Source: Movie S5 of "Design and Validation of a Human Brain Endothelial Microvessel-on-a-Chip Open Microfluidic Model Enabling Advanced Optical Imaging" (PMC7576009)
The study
The authors build an open microfluidic chip in which immortalised human brain microvascular endothelial cells (TY10) are grown under one-way flow on the wall of a hollow channel (lumen) cast in collagen I gel, for live imaging and permeability measurements.

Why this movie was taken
It is part of the permeability tests. Medium containing a human IgG1 antibody labelled with Alexa Fluor 568 (hmAb-AF568) is pumped through the lumen at 1 µl/min and imaged by spinning disk confocal (40x water objective). The caption says TY10 cells are present; Movie S4 has the same caption, so its wording may contain an error. Only antibody fluorescence is shown, as a heat map (blue low, red high; colour bar in intensity units); cells are not labelled separately. Left: the imaged field over time, scale bar 30 µm. Right: intensity by position (µm) and time (axis to 900 s); dashed lines at position 0 presumably mark the lumen-collagen boundaries.

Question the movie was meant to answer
How does antibody fluorescence in the lumen and surrounding collagen change over time during perfusion?

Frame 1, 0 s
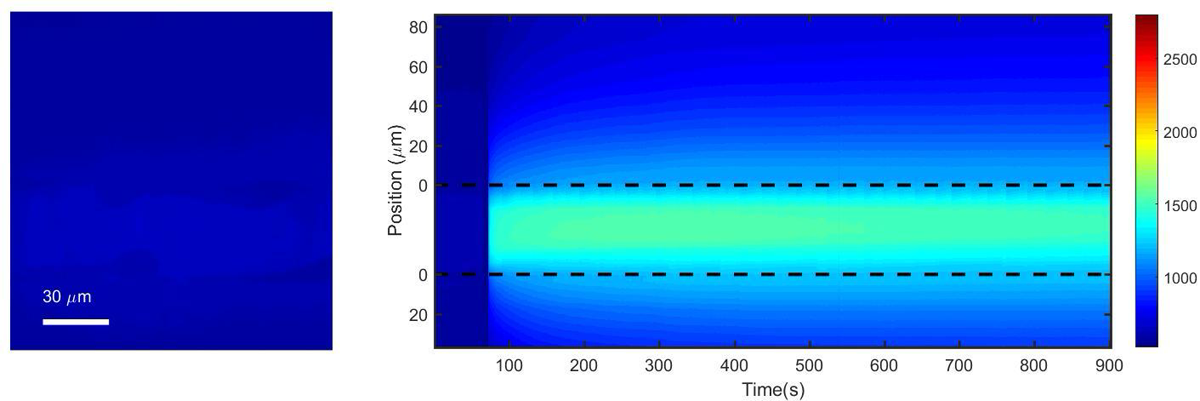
The system is a simplified human brain microvessel: a channel through collagen I gel, reported to be lined by TY10 endothelial cells. In the brain, such cells seal their neighbours with tight junctions and keep vesicular transport low, so an IgG of about 150 kDa crosses very slowly. Cultured lines are usually leakier. The collagen stands in for the tissue side, and its pores are wide enough for IgG to diffuse. The experiment delivers labelled antibody by flow and asks how fast it reaches the gel; a tight lining should hold a steep step at the wall, while gaps or bare wall should let signal spread outward.

At this moment the antibody has not arrived. Lumen and gel both sit near the bottom of the intensity scale, and the position-time plot, which already displays the whole run, stays at baseline until about 70 s. The lumen is just brighter than the gel, probably from medium autofluorescence or traces of antibody. Its edge is uneven, with dim indentations that could be endothelial cells bulging inward and excluding fluorescence, although an irregular collagen wall would look similar. With cells unlabelled and the caption uncertain, a continuous lining cannot be assumed.

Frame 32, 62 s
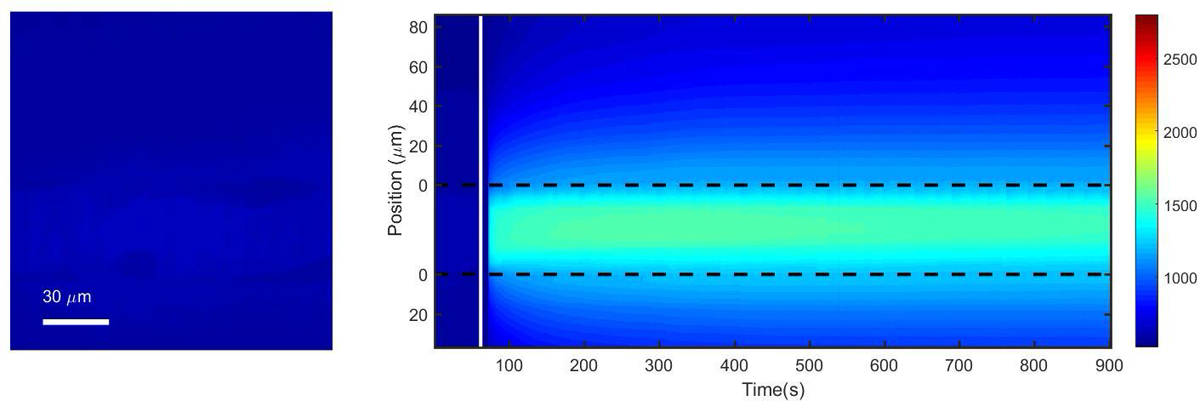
The microvessel is still waiting for its antibody: over this minute neither the lumen nor the collagen gains signal beyond small flicker, and both stay at the bottom of the scale. Nothing about the barrier has been tested yet, but the steady baseline gives a background against which later leakage can be judged.

The delay probably reflects labelled medium travelling through the upstream tubing and inlet. At 1 µl/min, roughly 70 s corresponds to just over 1 µl of dead volume. If all that flow passes through a channel about 45 µm wide, fluid moves at around 1 cm/s and should cross the field in a fraction of a second, so the lumen should fill almost at once, whereas IgG in the gel must diffuse.

The dim patches along the wall, including the bump on the lower side, hold their places, so they are fixed structures rather than drifting material. Attached endothelial cells or wall irregularities remain equally possible.

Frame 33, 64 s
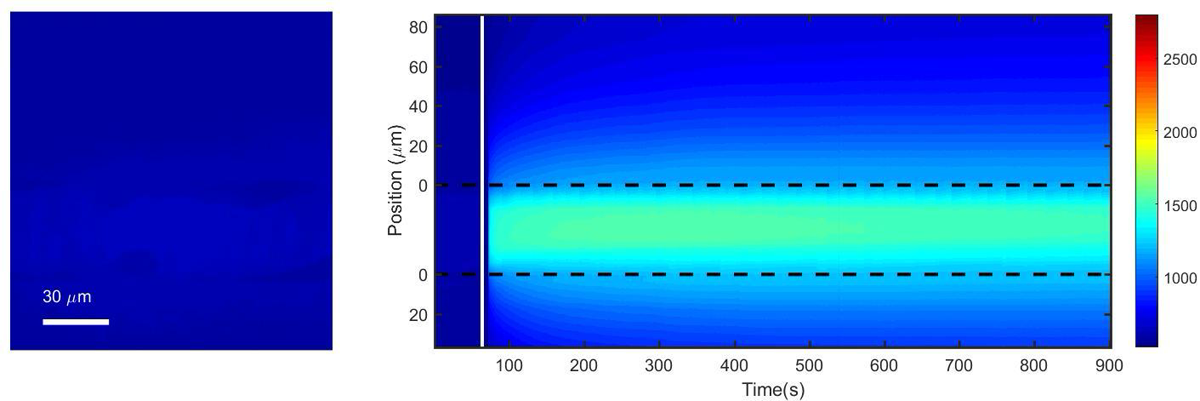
The microvessel has still received no antibody: the lumen's core is no brighter than two seconds ago, and the collagen beside it is unchanged. Toward both ends of the field the lumen is even slightly dimmer than at the start, by 10-20 units. That is less than one step of the intensity scale, so it may be drift, or fluid with less autofluorescence beginning to replace the old medium.

The absence of an early rise is informative. In laminar flow, fluid on the axis of a tube moves at about twice the mean speed, so labelled medium travelling through the tubing would normally arrive behind a dilute leading edge and brighten the lumen gradually. No such edge is visible, although the position-time plot puts the main rise only a few seconds later.

The dim bump and wall patches stay in place, as expected if cells or gel occupy that space. With no antibody in the lumen, the barrier is still untested.

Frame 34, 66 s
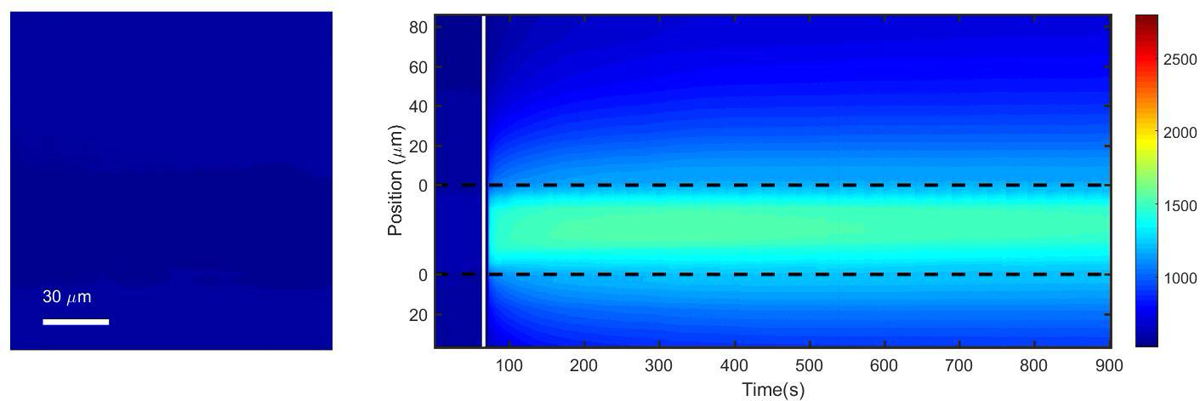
A gas bubble is probably passing through the microvessel. Within two seconds the lumen loses its weak background and becomes darker than the collagen beside it, as it would if the fluorescent medium were replaced by something without signal. Flow can exchange the lumen's contents this quickly, whereas the gel away from the wall keeps its background.

The dark band is also far wider than the lumen was, about 55 µm against 30-38 µm before, and its upper edge is nearly straight. The body that bulged from the upper wall can no longer be made out, and the lower bump is reduced to a low irregularity. A bubble under pressure would do this by pushing soft collagen and attached cells outward. A plug of less fluorescent liquid would explain the darkness but not the widening, unless a pressure pulse came with it, and a focus disturbance is also possible.

If cells line this wall, they are now being compressed and perhaps sheared by a passing air-liquid surface. The barrier to antibody is still untested.

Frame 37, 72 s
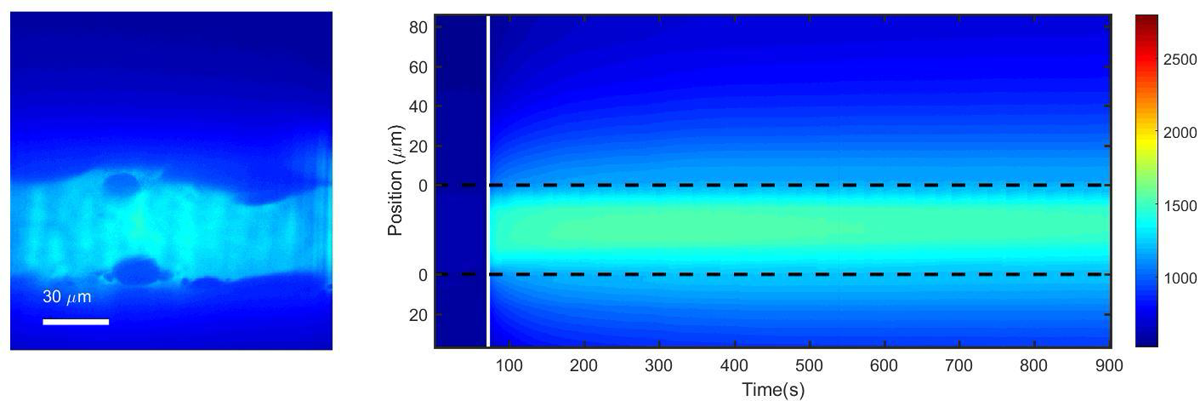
The antibody front has arrived: after the lumen stayed darker than the gel through 70 s, it fills to roughly 1,300 units within one 2 s step, about 70% of the rise that the plot shows. A bubble just ahead would explain such an abrupt front, because it keeps labelled and unlabelled medium from mixing in the tubing.

The antibody now outlines what it cannot enter. Two smooth ovals, roughly 12-22 µm long, remain dim at opposite walls, the lower flanked by bleb-like bodies. Around the upper one, antibody also lies on the gel side, in a place that was part of a dim bulge of the wall before the dark interval. Either the cell has lifted from the gel or its outer parts now admit IgG and the oval is what still excludes it, possibly a nucleus. Their rounded shape differs from a flat lining.

The collagen already shows a halo fading over tens of micrometres. IgG, at about 40 µm²/s in water, could diffuse roughly 10-20 µm in 2 s, but out-of-focus lumen light would add to this. Continued spread will be the better test of leakage.

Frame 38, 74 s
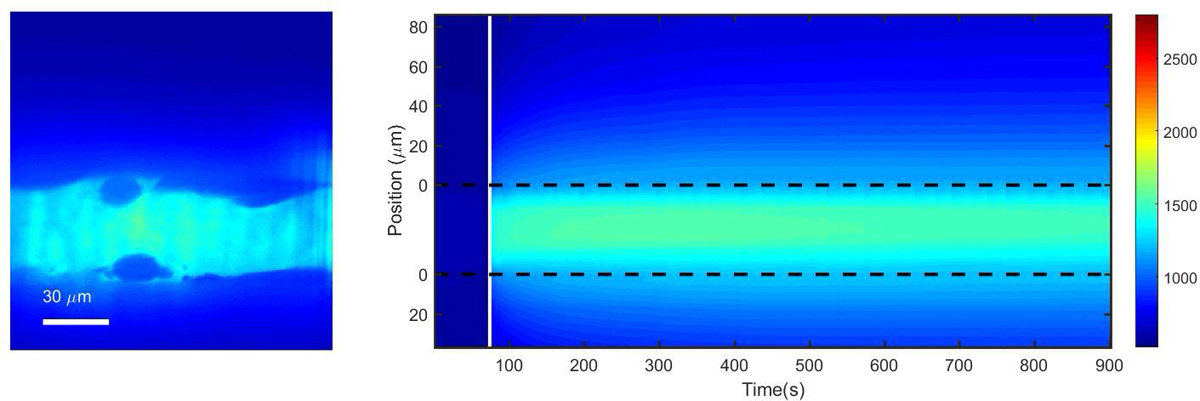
The channel recoils while it continues to enrich with antibody. The upper wall and its oval body move inward by about 2-5 µm, and most of the lower wall by about 1-2 µm. The upper wall returns almost exactly to where it lay before the dark interval, so soft collagen springing back after a pressurised bubble explains the movement better than a focus shift, although the upper oval's sharper outline suggests some focus change too.

The lumen core rises by roughly 80 units, to around 1,440, much more slowly than in the first jump, as the last unlabelled fluid is washed out. The brightest patches stay put despite flow, so they probably reflect uneven illumination rather than pockets of antibody.

Both ovals stay dim, so whatever bounds them, plasma membrane or nuclear envelope, still keeps IgG out. The gel halo does not spread; it withdraws about 3 µm together with the wall, which shows that much of it is tied to the lumen itself, as out-of-focus light or antibody very close to the wall would be.

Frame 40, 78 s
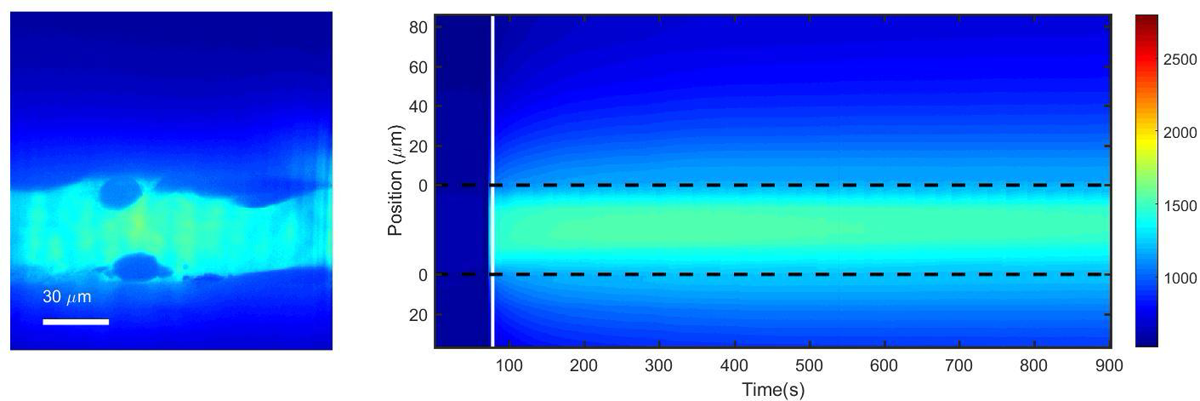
The microvessel has settled into steady perfusion, and antibody is probably beginning to move into the collagen. The lumen gains only a little more signal, so most of its exchange is done, while the gel beside the upper wall brightens slightly and its faint halo reaches a little farther out. IgG could diffuse roughly 15-20 µm in 4 s, so some entry is plausible, although blur from the brighter lumen could still explain such a small change.

The wall and both ovals now hold position, so whatever shifted them between 72 and 74 s has ended.

Antibody fills a wedge-shaped recess beside the upper oval, a possible route around a rounded cell. Downstream or upstream of it, a dim, tapered body about 40-50 µm long lies along the same wall, with signal on its gel side. Its shape suits a spread endothelial cell better than the ovals do, but a fold of collagen is possible. The upper oval brightens slightly along with the lumen, more likely from out-of-focus light than from uptake within seconds.

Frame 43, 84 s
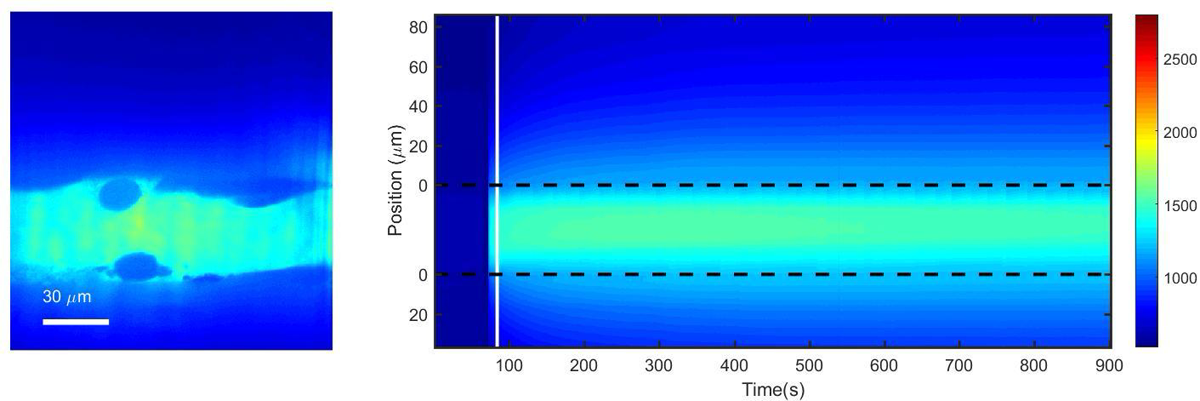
The collagen is now taking up antibody while the lumen nears its plateau. Over these 6 s the lumen's excess over background grows by only about 5%, whereas that of the gel along the upper wall grows by about 10%, and the faint halo reaches roughly 2-4 µm farther out. Blur from the lumen should level off with it, so this faster gain in the gel favours real entry, strengthening the tentative reading at 78 s. IgG could diffuse roughly 20 µm in this time, so diffusion alone is fast enough.

Signal still drops sharply at the wall. A partial endothelial barrier could cause this, but so could collagen admitting less antibody than free fluid, so leakiness cannot yet be graded.

The tapered body stays dimmer than the gel behind it, where signal rises most clearly toward its far end. Antibody probably reaches that side around the body or from above or below the focal plane, rather than through it. The recess holds its place, and neither oval shows clear uptake.

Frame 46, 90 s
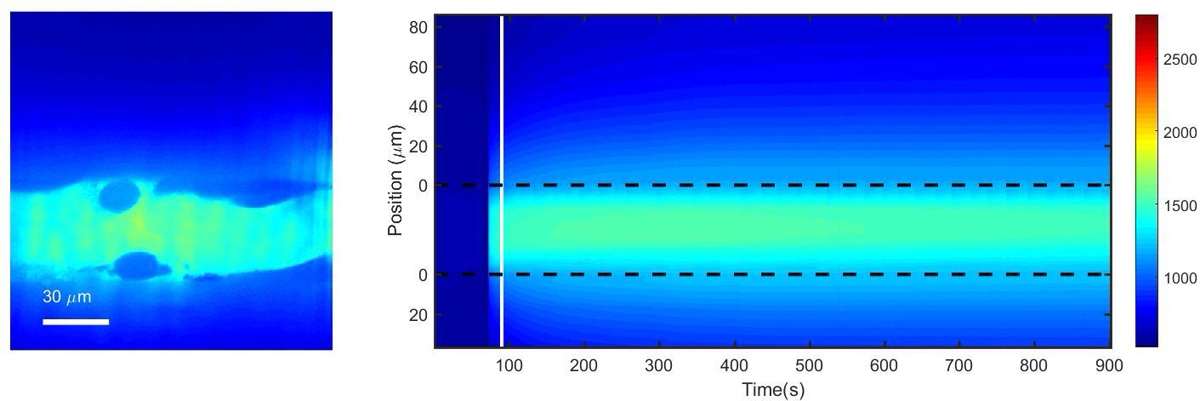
The collagen continues to take up antibody from a lumen that is now essentially constant. Over these 6 s the halo beyond the upper wall brightens slightly and creeps outward by a few micrometres, without a moving front. That gradual, fading profile is what diffusion from a steady source would give. Spread by diffusion grows with the square root of time, so from about 19 s after arrival each further step should be smaller, even if the wall does not change.

The lower wall begins to move. Opposite the far end of the tapered body, its edge rises by about 1.5-2 µm into the lumen while the rest of the wall holds still, so this is a local change rather than drift of the whole field. A layer on that wall may be swelling or lifting, or the collagen may still be recovering from the earlier stretch.

The gel around the tapered body brightens while the body itself stays dim, which supports a structure that excludes antibody, probably a cell. Both ovals also stay dim. The steep drop at the wall persists, but still cannot separate a leaky lining from bare collagen.

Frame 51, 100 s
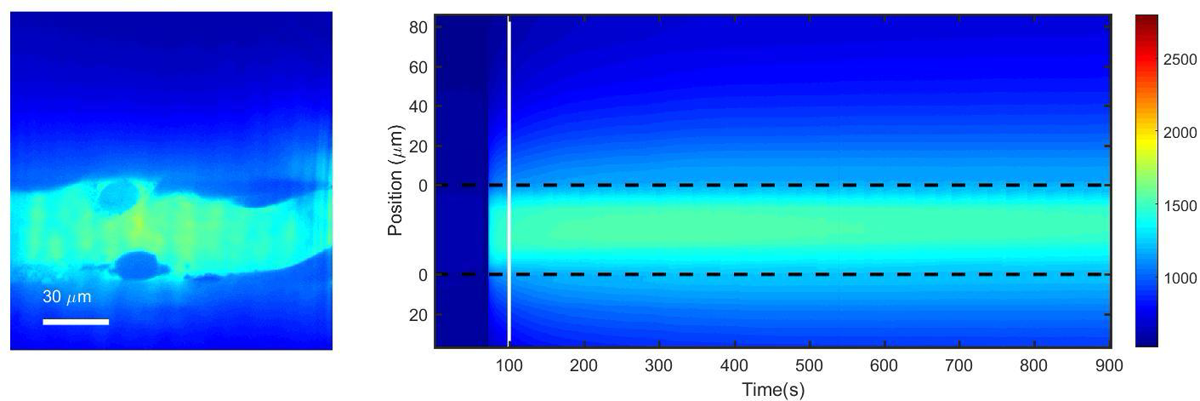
The upper oval is now admitting antibody, probably because it belongs to a cell whose membranes have failed. Its interior barely changes until 94 s, then brightens from roughly 1,170 to about 1,290 units, so it fades into a lumen that is nearly constant. The lower oval stays dim, which argues against a general rise in blur or a focus shift.

Endocytosis would be expected to produce bright puncta over minutes, whereas this rise is diffuse and takes seconds. IgG could cross a body this size in about a second, so a leaky membrane probably limits entry. The granular rim around the oval may be cytoplasm already filled with antibody, making the oval a nucleus whose envelope is now leaking.

The lower wall opposite the far end of the tapered body keeps advancing, by another 2-3 µm, and remains as dim as the ovals. A cell layer swelling or rounding would behave this way. With one cell failing and another stretch of wall moving, the lining looks disturbed, perhaps by the earlier bubble. The collagen halo grows only modestly, so neither event shows where antibody crosses.

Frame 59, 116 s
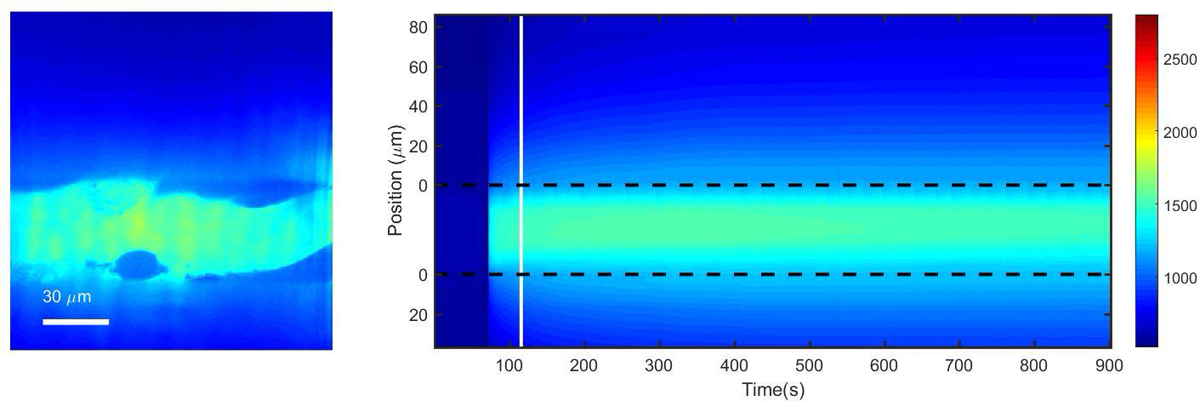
The compromised upper cell finishes filling with antibody. Its oval interior brightens quickly to about 1,410 units by 106 s, then more and more slowly to about 1,470 at 116 s, close to the surrounding lumen at roughly 1,600. Half of the filling takes only about 7 s from its start. Fast filling that tapers off is what IgG would do leaking into a finite space until concentrations match; continuing endocytic uptake would not stop there.

A faint outline, small dim granules at the rim and a weak inner arc persist, so the body has not washed away. The granules may be organelles or vesicles that still exclude antibody, and the arc may be chromatin or a nucleolus. If the oval is a nucleus, its envelope must be damaged, because intact nuclear pores largely exclude a 150 kDa protein.

The lower oval remains dim beside the same lumen, so this failure is local to one cell. The moving stretch of lower wall rises another 1-2 µm and also still excludes antibody. The collagen halo spreads a few micrometres with no sudden plume behind the filled cell, so its loss did not visibly open a new route into the gel.

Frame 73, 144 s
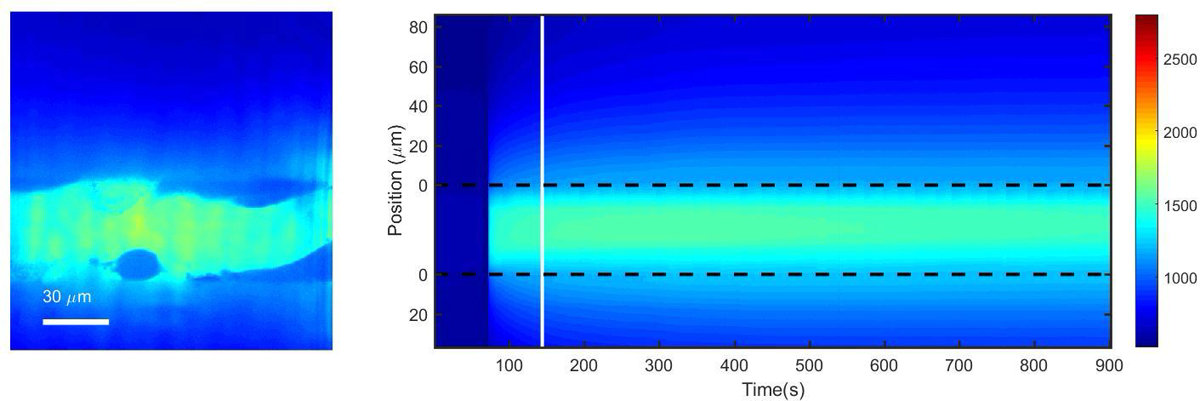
The collagen keeps taking up antibody from a nearly constant lumen, but more slowly. Over 28 s the gel along both walls brightens a little and the halo creeps about 3-8 µm outward, still as a smooth fade. Diffusion predicts this slowing: from 44 to 72 s after arrival, the spread should grow by only about 30%. The sharp step at the wall remains, so something there, either a partial lining or the gel's lower capacity for antibody, still keeps the collagen dimmer than the lumen.

The lower wall now shows that a layer covers part of it. Opposite the far end of the tapered body, the stretch that has been rising into the lumen stays dim while the gel behind it brightens, leaving a sharp border along the original wall line. Antibody is therefore reaching the gel around this layer, which probably consists of one or more cells that still exclude it.

The bodies flanking the lower oval shrink toward it while the oval stays clearly dim. The cell may be drawing in its edges as it rounds up, or the flanks may be blebs or cytoplasm admitting antibody. The filled upper cell keeps its faint outline and granules, which supports equilibration with the lumen.

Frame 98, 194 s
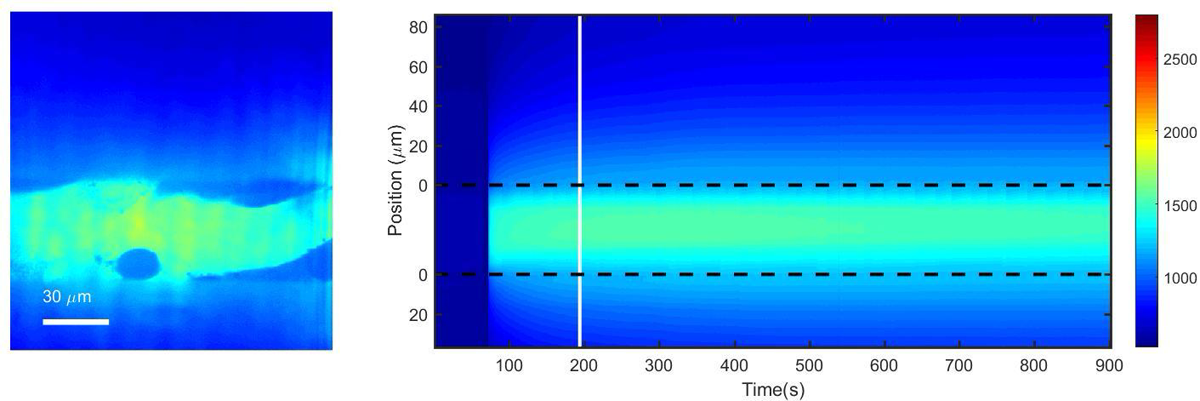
The collagen continues to load slowly with antibody while the lumen gains only about 1%. Over these 50 s the gel next to the upper wall brightens modestly and the halo creeps about 3-10 µm outward, most in its faint outer part, with no burst or new plume to suggest a widening leak. Slowing is expected not only from diffusion's square-root law but also because a narrow channel feeds an ever larger ring of gel. Hindered entry at the wall, or antibody draining away elsewhere in the gel, could slow it further.

The dim layer on the lower wall rises another 1 µm or so and reaches its strongest contrast: the gel behind it has brightened further while the layer itself has hardly changed. It has now advanced 6-9 µm into the lumen since 84 s, so the channel is narrower there.

The upper cell stays equilibrated with the lumen, and two small dim granules now stand out beside it, so its remnants are still attached despite flow. The lower oval still excludes antibody about two minutes after arrival; its slight brightening is no larger than that of the lumen and is probably scattered light. The tapered body also remains dim.

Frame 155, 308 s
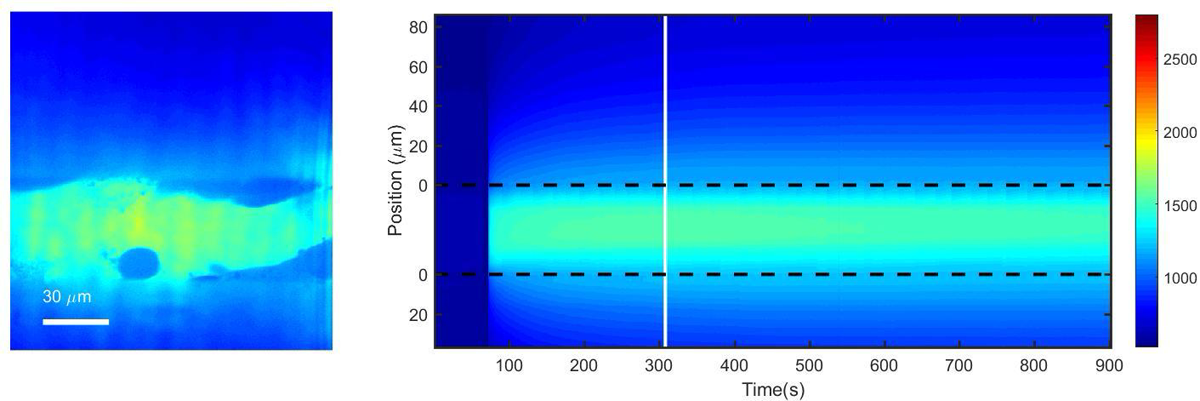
The layer on the lower wall is beginning to admit antibody. Until about 194 s it excluded IgG, but over the next 114 s it brightens by about 50 units while the gel behind it gains only about half as much, and small dim granules appear within it. The tapered body, lying opposite it, gains almost nothing, so scattered light does not explain the change. Cells losing membrane integrity over minutes, more slowly than the upper one did, would fit; antibody seeping under a lifted layer is another possibility.

The collagen keeps loading slowly, its halo spreading 4-10 µm without a plume. A narrow dim strip along the upper wall, from the tapered body toward the filled cell, becomes clearer as the gel beyond it brightens. Out-of-focus lumen light should fade steadily from the wall, so gel brighter than a strip nearer the lumen is good evidence for antibody in the collagen. The strip is probably flattened endothelial cells excluding IgG, which favours a partial lining over bare wall, though compacted collagen could look similar.

The lower oval stays dim and has grown slightly taller, while a thin process at its side shortens and lifts toward it, as a cell that is rounding up would do.

